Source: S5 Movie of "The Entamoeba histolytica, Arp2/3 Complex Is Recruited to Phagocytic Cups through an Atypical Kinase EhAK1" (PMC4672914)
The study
The authors study how the actin machinery is linked to particle uptake in the parasite Entamoeba histolytica, focusing on EhARPC1, a subunit of the actin-branching Arp2/3 complex. They lower EhARPC1 with tetracycline-inducible antisense RNA and test what this does to the cells, including how they move.

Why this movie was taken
It is the control for the motility test. The trophozoites (strain HM-1:IMSS) carry the empty Tet-O-CAT (TOC) vector, with no EhARPC1 construct; the text says the comparison was made in the presence of tetracycline. The companion movie shows cells expressing EhARPC1 antisense RNA. Single panel, greyscale transmitted light (it looks like DIC), no fluorescent marker. 180 frames; the printed clock runs from 0 to 1.790 s, matching the 10 ms interval in the methods, but amoeboid movement is normally much slower, so the true speed is uncertain. Scale bar 10 µm.

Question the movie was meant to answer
How do trophozoites carrying the vector alone move and change shape, as a baseline for judging the antisense cells?

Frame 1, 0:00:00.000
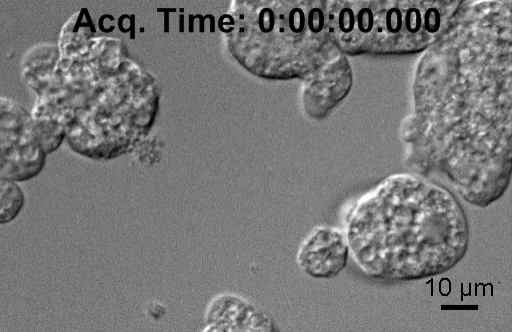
These Entamoeba histolytica trophozoites crawl by pushing out blunt pseudopods. In other work on this amoeba, internal pressure builds, drops suddenly as if the cortex breaks, and drives cytoplasm into an expanding bleb (PMC5569094); in blebbing amoebae a new actin cortex then forms beneath the detached membrane while the old one is degraded (PMC12699424, on Dictyostelium). The Arp2/3 complex nucleates branched actin, which can support protrusions and the cups that engulf particles. Because these cells carry only the empty vector, their EhARPC1 should be undisturbed, so they show the baseline against which the antisense cells are judged.

At the start, the trophozoites differ widely in size and shape, from a large rounded cell about 32 µm across to a broad, elongated one over 50 µm long, and several touch or crowd together. A granular ball about 13 µm wide sits against the large rounded cell; it could be a small separate cell or a protrusion joined by a thin neck. The cytoplasm is packed with granules and vesicles, as expected of a cell that feeds constantly by endocytosis; a smoother round patch in the large rounded cell is possibly its nucleus. A blunt lobe projects from a large upper cell into open space. It could be a pseudopod, but it contains granules and may be a small neighbour pressed against that cell. The elongated cell bears small, clearer bulges that resemble blebs. One frame cannot show whether any of these are extending or retracting.

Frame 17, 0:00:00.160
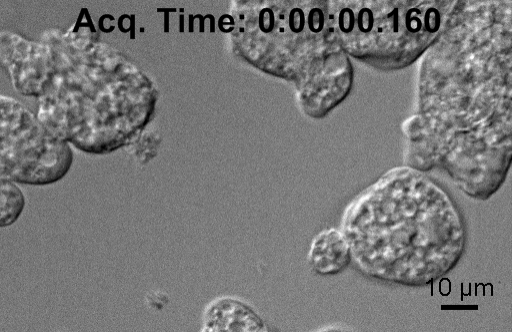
The vector-control trophozoites are actively remodelling, and their main protrusions are true pseudopods. In the large cell of the left-hand cluster, a lobe that began as a short bulge pushes about 8 µm outward by 0.14 s. Granules and a round vacuole fill it as it lengthens, so endoplasm is streaming in behind the front, probably driven by actomyosin pressure. The cell's far edge barely moves, so this is extension rather than whole-cell travel. The extension then ends abruptly: at 0.15–0.16 s the lobe blurs and shifts toward its outer side and the granules behind it jump, while every other cell continues smoothly. The cell itself therefore rolled or contracted, perhaps after losing its hold on the substrate; a change of focus would have affected all the cells.

The neighbour below advances about 7 µm beneath this cell, led by a smooth, granule-poor rim with a vacuole-like body behind it. Such clear caps fit cytosol entering a bleb-like front before the organelles follow, but unlabelled images cannot reveal actin.

A cell beside the upper lobe also bulges outward, and the elongated cell's small side bleb persists. The ball on the large rounded cell shrinks to about 11 µm. Taken literally, the clock implies 40–60 µm/s, whereas maximum cytoplasmic flow in this amoeba averages about 9 µm/s (PMC5569094), so real time was probably at least several times longer.

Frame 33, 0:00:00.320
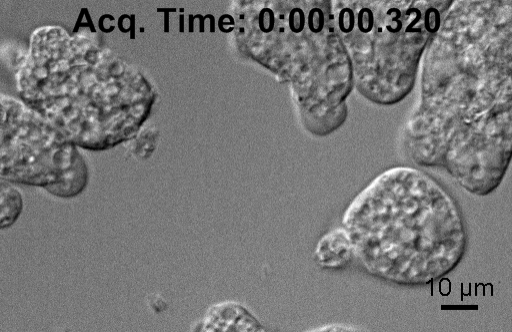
The control trophozoites are advancing in bleb-like steps, with a clear bulge inflating first and granular endoplasm following. The upper cell's lobe pauses, then a smooth, organelle-free cap bursts from its tip; granules enter it as the lobe reaches about 5 µm further. This continuous filling makes the lobe a pseudopod rather than a separate neighbour. The adjacent cell advances about 9 µm more steadily, its thin clear rim repeatedly forming and filling.

In the lower cell of the left-hand cluster, a clear cap swells beyond a sharp curved boundary that still holds back the granules and vacuole-like body. That boundary is probably the old actin cortex, left behind as membrane detaches under actomyosin pressure and later dismantled.

Its large neighbour finishes its sudden rearrangement within two or three frames: the long lobe leaves the focal plane on the outer side, and a rounded, granule-filled bulge stands in focus beside it. The cell then draws in that side and becomes more compact, so a pseudopod can be abandoned far faster than it was built. The elongated cell's small bleb is overtaken by a spreading clear margin. The large rounded cell stays put while its attached ball shrinks further and is drawn closer, as a retracting protrusion would be. Protrusive activity thus varies widely even among controls.

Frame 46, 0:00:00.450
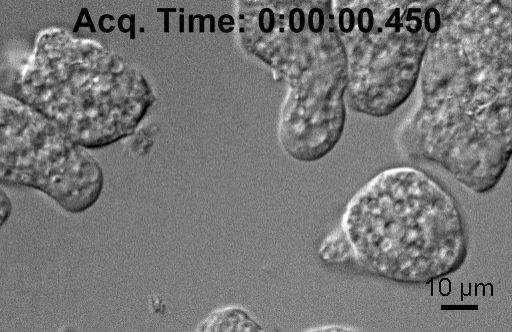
The control trophozoites are turning clear bulges into granule-filled pseudopods. In the upper cell, granules invade the clear cap almost at once, and a large vacuole later follows them toward the tip. The lobe lengthens steadily by about 7 µm while its end swells from roughly 12 to 18 µm wide. The waist at its base stays nearly in place, so endoplasm is being driven through a collar, probably of stiffer cortex, into a weaker front.

In the lower cell of the left-hand cluster, the curved boundary disappears and granules spread into the cap, which advances about 5 µm as a smooth lobe. This supports the boundary being a temporary barrier, consistent with dismantling of an old cortex, though actin itself is unseen.

The adjacent upper cell advances only about 3 µm. The elongated cell's clear margin widens without comparable filling. The large rounded cell stays put, but its small attached body tapers into a cone, possibly a retracting protrusion or tail.

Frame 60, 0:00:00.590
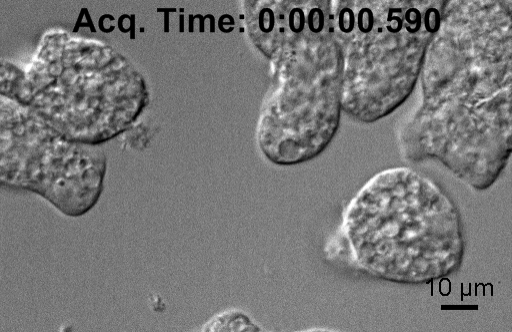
The control trophozoites are now broadening and steering their pseudopods more than lengthening them. The upper cell's lobe bends away from its neighbour, pushing its free flank about 5 µm sideways while the tip gains only about 1 µm. Granules keep close to the membrane throughout, so here the front spreads without a new clear cap. Its base loosens into a wider neck as the cell body behind draws in slightly, so endoplasm is still being transferred forward. The vacuole-like body settles near the tip; at about 5 µm and smooth, it could equally be the nucleus.

The left-hand cluster's lower cell also widens, filling the space against its neighbour as vacuoles occupy its former clear cap. Probably a rebuilt cortex now resists further extension at the tip, though actin is unseen. Its neighbour's pointed edge retracts and rounds.

The large rounded cell stays put while its attached cone shrinks, favouring a retracting protrusion, although some of it may be leaving focus.

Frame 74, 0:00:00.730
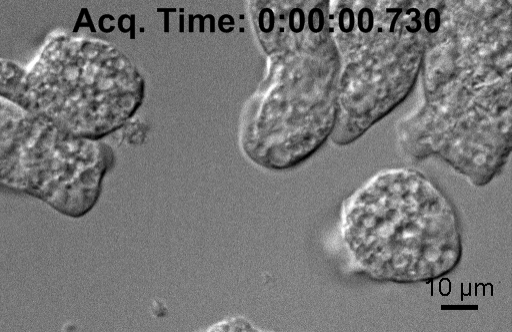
The control trophozoites are now steering by opening new clear bulges beside or at an angle to their established fronts. The upper cell's lobe at first changes little. Late in the interval its free flank swells about 5 µm sideways while its tip gains only about 1 µm. A clear rim lifts outside a sharp line that follows the former edge, and granules are already entering its lower part. This probably marks membrane detaching from a weakened side cortex under cytoplasmic pressure, so the turn that earlier lacked a clear cap now continues by blebbing.

The adjacent cell redirects sooner: a granule-poor cap forms early at its tip and advances about 6 µm along its neighbour, while its free side flattens and the rounded front becomes pointed.

The lower cell of the left-hand cluster stalls at its old tip, but a small clear bleb appears late near its neighbour. The large rounded cell stays put. Its attached cone, which shrank while still in focus, now blurs into a haze beside the cell, so what remains of that protrusion has probably lifted out of the focal plane rather than been fully withdrawn.

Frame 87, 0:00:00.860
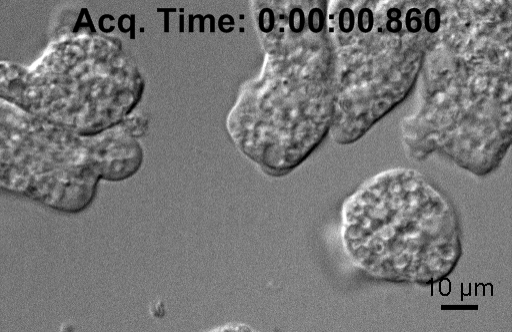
The lower cell of the left-hand cluster switches fronts, turning its small bleb into a new pseudopod. The bleb first inflates as a smooth, organelle-free dome while granules stay behind a sharp line at its base. Only after most of its growth do granules break through, and they then fill it quickly, leaving a thin clear rim. The dome advances about 7 µm, while the old tip draws back 1–2 µm. This repeats the barrier-then-filling sequence, and probably reflects cytoplasm being diverted from a stiffened front into a newly weakened site, with the old cortex at the base breaking down. Actin remains unseen.

Granules also fill the upper cell's side bulge, which gains about 3 µm and becomes angular. A small clear cap then opens at its tip, so side and tip fronts alternate. The adjacent cell's cap fills with little advance, and the elongated cell's pointed corner retracts about 3 µm.

The rounder cell in the left-hand cluster gains a faint, out-of-focus bulge, probably a protrusion above or below the focal plane. The large rounded cell stays put.

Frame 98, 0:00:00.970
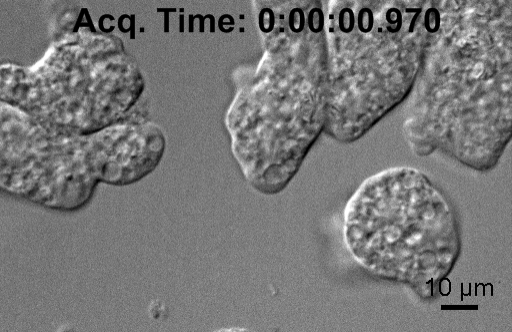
The control trophozoites are consolidating the fronts they have just opened. The lower cell of the left-hand cluster drives its new pseudopod another 6 µm or so outward, while its old tip barely moves. Granules fill the lobe, and vacuoles now sit at its base and near its tip, so the switch of front has held and endoplasm is streaming in freely. The out-of-focus bulge on the cell above it also lengthens, and a vacuole shows inside it, so this too is filling as a protrusion.

The upper cell returns to tip-led growth. Its clear cap advances about 5 µm in small steps, and the vacuole-like body follows about 4 µm behind a rim that stays granule-free. The lobe tapers as its inner flank draws away from the neighbour, while its side bulge stalls. Cytoplasm is probably being squeezed from the stiffened flanks into the weaker tip. A faint, out-of-focus bulge also appears beside its neck.

The large rounded cell, which until now had only drawn in its attached protrusion, pushes out a small bulge late on, about 4 µm long, so it can protrude without travelling. The adjacent cell only blunts its tip, and the elongated cell's corner retracts slightly further.

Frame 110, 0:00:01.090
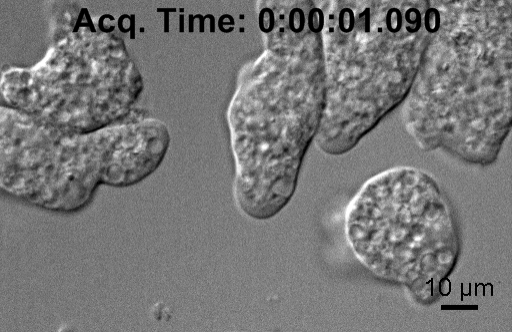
The upper trophozoite keeps to its tip, repeating the bleb-and-fill cycle there. A clear cap opens first, beyond a sharp curved boundary next to the vacuole-like body. Granules then break in, and the vacuole-like body follows and is pushed against the inner flank as further, thinner clear rims form. The tip gains about 7 µm while the angular side bulge smooths and the lobe slims, so probably most of the cytoplasmic pressure is now released at the tip.

The adjacent cell restarts by moving its front. A small clear bleb emerges beside the contact with its neighbour, separated from the old tip by a notch, then broadens over that tip into one cap. It advances about 4 µm, and granules have begun to enter it.

The large rounded cell's small bulge widens and acquires granular contents, gaining only 1–2 µm. The left-hand cluster's new pseudopod slows similarly. Its upper neighbour sends granules on into its still blurred upper bulge while rounding its opposite end into a knob, probably by contraction, so that cell is shifting its contents from one end to the other. The elongated cell's corner keeps retracting and its side bleb flattens.

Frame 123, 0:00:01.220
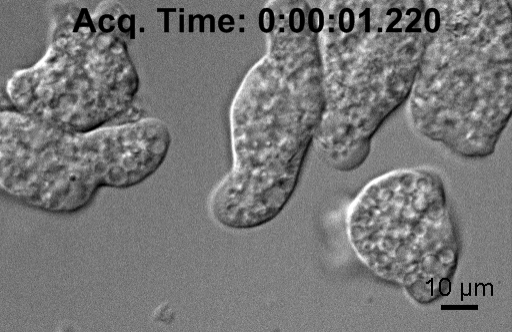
The upper trophozoite turns again, by shifting its bleb-and-fill steps to one side of the tip. A shallow clear rim opens on the free side of the tip and granules follow closely. Repeating this in small steps carries that side about 6 µm outward, while the tip gains only 2–3 µm along the old axis. The vacuole-like body stays against the inner flank as granules fill the new front. The neck narrows and a notch forms where the lobe bends, so cytoplasm is probably being squeezed past a stiffer collar toward a locally weakened cortex.

The adjacent cell first fills its cap, then inflates a clear dome on the side away from its neighbour, gaining about 4 µm. Granules have only partly entered the dome.

Other edges withdraw: the elongated cell's lower corner retracts about 2 µm as its margin smooths, and the left cluster's upper cell draws in its knob by a similar amount. That cell becomes roughly triangular as its filled upper lobe merges with the body and a second lobe rises beside it, so its cytoplasm is moving away from the knob. The lower cell's pseudopod has stalled but persists. The large rounded cell changes outline without travelling.

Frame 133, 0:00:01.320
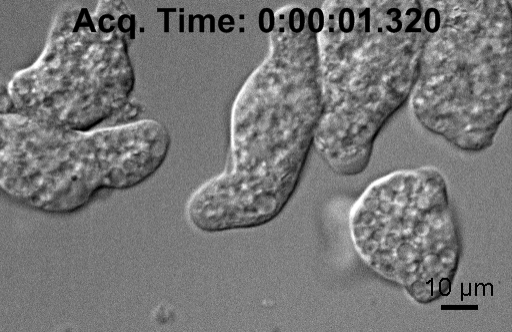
The upper trophozoite completes its turn: its front now grows almost at right angles to the cell body. A thin clear rim leads, and granules soon fill the lobe behind it, carrying the tip about 6 µm sideways while the outer side of the bend barely moves. The notch at the bend stays in place and the vacuole-like body lags near the opposite flank, so the cell is extending a local front rather than swinging the whole lobe. The cell's narrow opposite end comes into view and looks rounded, suggesting that its rear is being drawn in, probably by actomyosin contraction, and that protrusion is now accompanied by net travel.

The adjacent cell's clear dome broadens but gains only about 1 µm. A curved boundary still holds back the granules, so here filling lags well behind inflation, perhaps because the old cortex persists.

The elongated cell's lower end retracts another 1–2 µm. The left cluster's lower pseudopod remains stalled, and the large rounded cell stays put.

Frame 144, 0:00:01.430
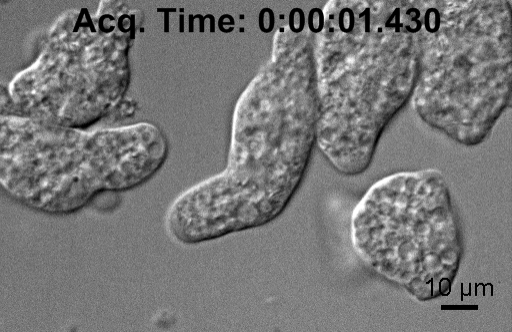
The upper trophozoite is now travelling as a whole, because its rear advances about as fast as its front. A narrow clear rim leads with granules close behind, carrying the tip another 5–6 µm in the turned direction, while the rounded rear is drawn forward about 5 µm and slims. The vacuole-like body, which had lagged, moves forward along the lobe, so endoplasm is flowing around the bend past a notch that stays nearly in place. Matched movement at the two ends fits posterior contraction supplying the flow; in other work on this amoeba, rear forces rise after pressure and flow, pointing to myosin-based retraction (PMC5569094).

The adjacent cell completes its delayed filling with almost no tip advance. The curved boundary holds at first, then fades as granules spread through the dome, leaving a thin rim. This fits breakdown of an old cortex, and shows that filling need not push the front further.

In the left-hand cluster, the lower cell's stalled pseudopod draws back about 1 µm, while a smooth, granule-free bleb swells about 3–4 µm from the notch at its base, then holds its size. Pressure probably found a weak site there, but this bleb has not become a new front. A faint, out-of-focus bulge also appears on the flank of the cell above.

The elongated cell's lower end retracts another 1–2 µm. The large rounded cell stays put as its bulge smooths.

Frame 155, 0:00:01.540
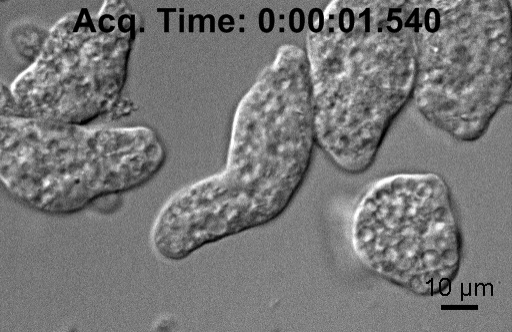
The upper trophozoite keeps travelling as a whole, its front and rear still moving at matched rates. The tip gains another 5–6 µm along the turned axis, with granules close behind a thin clear rim. Its rear, now fully in view as a narrow, granule-poor knob, moves about 5 µm in the same general direction, and vesicles in the main body shift toward the bend. The notch stays in place as cytoplasm passes it. The knob resembles a uroid, the contractile tail known in this amoeba, whose actomyosin is needed to retract the cell body (PMC11302856), so contraction there probably helps drive the flow, though no motor is visible.

The adjacent cell's tip stays stalled, but its upper flank spreads 2–3 µm into space the passing rear vacates.

In the left-hand cluster, the lower pseudopod flattens back into the body and its side bleb persists without filling. The bulge on the upper cell's flank first swells as a smooth, clear dome, then comes into focus as a round body about 9 µm wide with granules inside. That order matches the bleb-and-fill sequence of the other fronts and favours a protrusion, although its join to the cell is not clear. The elongated cell's lower end retracts about 1 µm, and the large rounded cell stays put.

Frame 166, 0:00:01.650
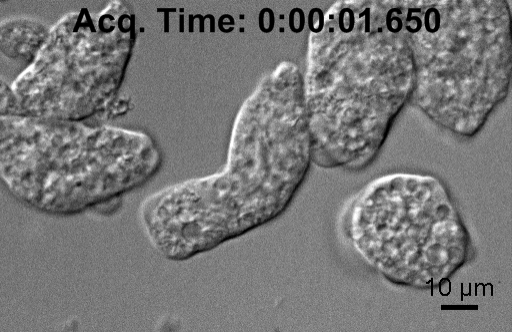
The upper trophozoite keeps travelling, now led by rear retraction. Its narrow rear knob moves 4–5 µm forward while the front gains only about 3 µm, mostly on one corner, so the lobe becomes broad and square. The vacuole-like body now lies inside that lobe. Posterior contraction is probably pushing endoplasm past the bend into a front that widens as its tip resists, and the next turn may start at the growing corner.

The adjacent cell answers its stalled tip with another bleb. A clear dome appears abruptly midway through the interval, beside the contact with its neighbour, and reaches 4–5 µm. It then holds its size, with granules still behind a sharp boundary, while the old tip draws back about 1 µm.

The large rounded cell rounds up as a clear rim comes into focus on one side and a small bulge opens opposite, so it protrudes without a dominant front. In the left-hand cluster, the out-of-focus body enlarges to about 12 µm and appears continuous with the upper cell, favouring a filled protrusion. The lower cell's blunt tip withdraws about 1 µm.

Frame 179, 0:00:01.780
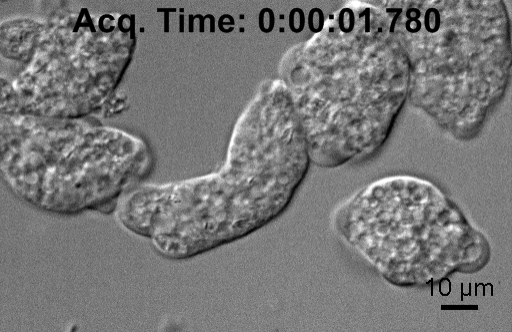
The upper trophozoite turns again from the growing corner, as suspected, by opening a new bleb there. A clear dome inflates first, then granules fill it, leaving a thin rim; the corner gains about 7 µm while the other corner stalls behind a notch. At about 1.74 s this front meets the left cluster's lower cell, pressing along its flank and against its unfilled side bleb, and its advance slows over the last frames. Its rear knob moves forward about 5 µm, so travel continues, probably with posterior contraction helping the flow.

The adjacent cell opens a front on its upper flank, beside the departing rear. A clear dome swells about 6 µm before granules and a large vacuole enter. Its lower bleb also fills but hardly advances, so filling and extension again separate.

The large rounded cell is no longer merely rounding: a late clear bulge gains about 4 µm and receives a vacuole, while the opposite side becomes pointed. The elongated cell's retracting lower end forms a small clear cap. The left cluster's lower cell had begun withdrawing its tip before the contact and draws it back 2–3 µm in all, so the encounter did not start that retraction. These vector controls retain vigorous, repeatedly redirected bleb-and-fill protrusion to the end.

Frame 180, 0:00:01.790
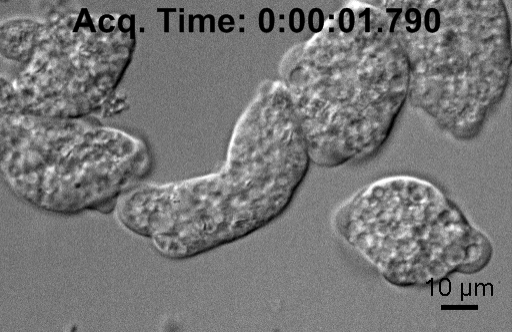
The control trophozoites hardly change in outline in this last step, which is a single frame and too short for a bleb to inflate and fill. Inside the upper trophozoite, however, the endoplasm is streaming: granules in the main body shift about 0.4 µm toward the bend, and those in the front lobe shift about 0.3 µm toward the tip. The two-cornered front, the bend and the rear knob nearly hold their outlines meanwhile. Granules across both regions move together, while those in the large rounded cell scarcely shift, so this is directed flow within a nearly fixed cortex rather than local jostling. The large rounded cell's clear bulge grows by at most about 0.5 µm, and its vacuole stays within it.

The baseline for the antisense cells is thus frequent blebbing, usually followed by granule filling, with repeated changes of front. Sustained travel was clear mainly in the upper cell, so protrusive activity alone is not a measure of motility. The movie does not show how much of this depends on EhARPC1.

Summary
*Entamoeba histolytica* trophozoites move by blebbing: in other work, internal pressure, probably raised by actomyosin contraction, drives cytoplasm through weakened cortex into expanding blebs (PMC5569094). Here the controls often inflated clear bulges that granules then filled. The upper cell's lobe lengthened from about 0.25 to 0.45 s, bent at 0.59 s and grew from its tip until 1.09 s. It turned nearly at right angles by 1.32 s, then travelled as a whole, its rear following from about 1.32–1.43 s onward. It turned again at 1.68–1.78 s and met the left cluster's lower cell at about 1.74 s. Its neighbour advanced, stalled and reopened fronts at its tip, beside the contact and on its upper flank. The left cluster's lower cell switched fronts from 0.73 to 0.86 s, extended until about 1.09 s, then stalled and withdrew. The cell above it built a long lobe, abandoned it within a few frames at 0.15–0.18 s, and later protruded elsewhere. The elongated cell mainly retracted its lower end. The large rounded cell drew in an attached body, then protruded late without clear travel. Contraction and cortical weakening are inferred. The printed clock probably runs too fast, so these times give order rather than reliable rates.

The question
The movie answers the question partly. It shows clearly how vector-only cells change shape: blunt, bleb-like bulges usually fill with granules, and fronts are repeatedly redirected. The lower left cell shows inflation and filling from 0.32 to 0.45 s and a front switch from 0.73 to 0.97 s; the upper cell shows turning at 1.22–1.32 s and rear-following travel from about 1.32 to 1.78 s. As a motility baseline it is weaker. Only one cell travelled clearly as a whole, and several are cut off by the field edge. Speed cannot be trusted: taken literally, granules would stream at about 30–40 µm/s, against a maximum flow averaging about 9 µm/s in other work. The companion antisense movie has the same printed clock and frame count; its cells stay mostly rounded in place, and their outlines change about a quarter as much over 40 frames. That contrast rests on one field each, so more cells are needed to show what EhARPC1 contributes.

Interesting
1. Granules wait behind a sharp boundary for variable periods, and filling need not extend the front (adjacent cell, 1.32–1.43 s). An old cortex may act as a temporary gate. I am confident of the delay, but only moderately of its cause. Imaging live actin and membrane markers together would test it.

2. The notch at the upper cell's bend shifts only 2–3 µm while the front and the rear each advance roughly 20 µm (1.32–1.78 s). It could be a stiff cortical collar or an adhesion anchoring the turn. The nearly fixed position is clear; the mechanism is a guess. Interference reflection imaging, labelled myosin II and local laser ablation could separate these possibilities.

3. The large rounded cell protrudes without travelling (from 0.97 s), so protrusion and propulsion may be separable, perhaps through weak adhesion or lack of polarity. Confidence is low, from one cell. Traction force imaging, varied substrate coating and tracking of many cells would test this, including in antisense cells.

